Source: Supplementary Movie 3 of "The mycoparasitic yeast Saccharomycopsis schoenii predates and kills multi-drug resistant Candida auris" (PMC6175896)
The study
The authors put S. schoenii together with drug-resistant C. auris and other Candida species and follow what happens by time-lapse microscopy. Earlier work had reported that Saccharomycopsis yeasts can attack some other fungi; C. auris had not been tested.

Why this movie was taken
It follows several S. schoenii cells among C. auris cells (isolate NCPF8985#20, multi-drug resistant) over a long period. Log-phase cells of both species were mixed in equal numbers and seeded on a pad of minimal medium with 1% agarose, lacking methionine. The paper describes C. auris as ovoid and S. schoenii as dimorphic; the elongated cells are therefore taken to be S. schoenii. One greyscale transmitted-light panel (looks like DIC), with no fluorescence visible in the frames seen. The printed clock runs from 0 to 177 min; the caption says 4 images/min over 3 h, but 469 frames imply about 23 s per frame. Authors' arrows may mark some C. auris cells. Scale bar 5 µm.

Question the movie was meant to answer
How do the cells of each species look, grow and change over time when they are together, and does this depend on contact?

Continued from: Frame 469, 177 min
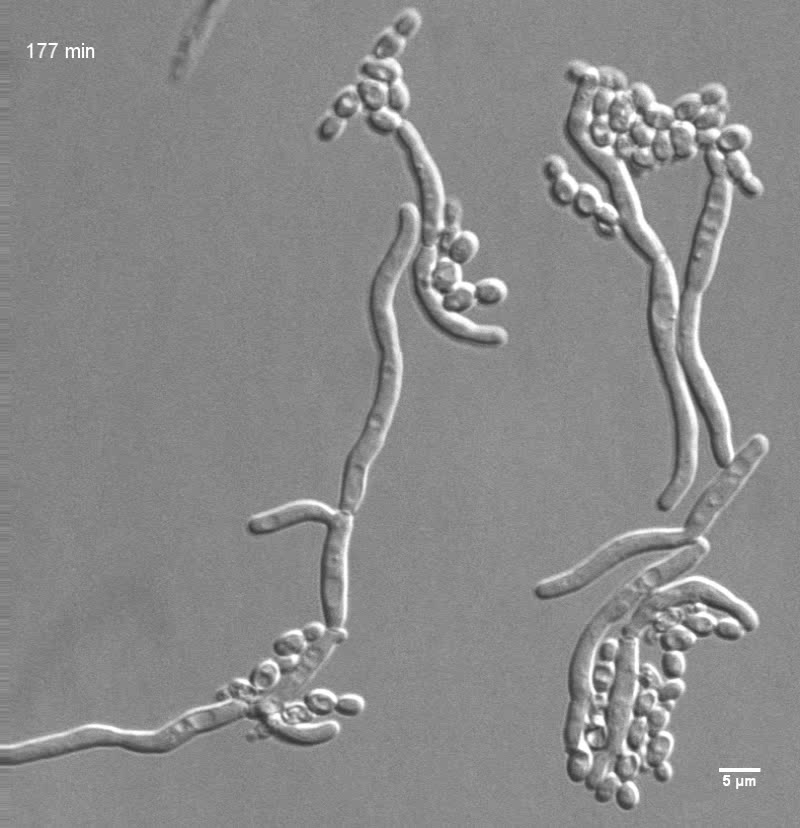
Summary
S. schoenii and C. auris both grew on the methionine-free pad, but S. schoenii apparently killed some of the C. auris cells it touched. S. schoenii filaments lengthened at their tips, formed septa from about 55 min and branched, while C. auris budded into clusters. The first two victims changed from about 14 min, collapsed near 24 and had shrunk by 44. Two more followed by about 63–67 min and several from 86–88 min. Around 100–112 min, cells that had survived contact for over an hour failed; further victims collapsed near 129, 145 and 150 min. Typically a touched cell gained a swollen, vacuole-like inclusion, lost it abruptly about 8–17 min later, then turned granular and shrank, as expected if the membrane fails. Young buds often died with their mothers; larger partners and other neighbours often survived. Other work on Saccharomycopsis points to a penetration peg that lets the attacker feed (PMC6508603, PMC11392346), perhaps replacing sulfur it cannot assimilate; neither peg nor feeding was clearly resolved here. Both species slowed after about 145–162 min. The last frames all read 177 min and show no further change.

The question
The movie answers this partly. It shows clearly that elongated S. schoenii extends, divides and branches, that ovoid C. auris buds, and that touched C. auris cells can collapse (24, 72–77, 96–112, 129 and 143–151 min). Contact dependence is well supported: clear deaths were confined to touched cells and buds joined to them, while the initially contact-free group grew more than fourfold in area by 154 min. S. schoenii reached it only near the end. Contact was not sufficient within three hours, since many touched cells kept budding. One free group is a small control, no viability dye was used, and a short-range secreted toxin is not excluded.

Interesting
1. C. auris victims wait for very different times in contact, then go from swollen inclusion to collapse in about 8–17 min. Several small buds failed with their mothers, but two large partners survived. A slow local step, perhaps wall digestion or peg formation, may precede breach, with damage following open cytoplasm. The timing is fairly certain, the mechanism a guess; in S. cerevisiae, daughters can die with attacked mothers even after mitosis (PMC11392346). Label walls and bud necks and add a membrane-permeability dye.

2. Several S. schoenii tips paused while adjacent prey were attacked (short killer about 82–105 min, outer tip 78–102, downward tip 74–100, curved tip 57–108) and resumed around or after collapse. Attack may suspend growth, as described against S. cerevisiae (PMC11392346). But one prey-free tip paused from 51 to 65 min as a septum formed, and a kill-free filament paused at about 97–122. The short killer's idle upper pole started at about 130 min with its septum, not when its prey died near 101. Confidence is moderate for timing, low for cause. Label nuclei and pegs together and compare tips with and without prey.

3. S. schoenii tips, including prey-free ones, nearly stopped at about 145–160 min, and the contact-free C. auris group stopped expanding near 162, with large inclusions in untouched cells. A shared limit, such as nutrients, oxygen or imaging stress, is likelier than sulfur alone, because C. auris should make methionine. The slowdown is fairly certain, its cause unknown. Image each species alone on fresh pads with and without methionine.

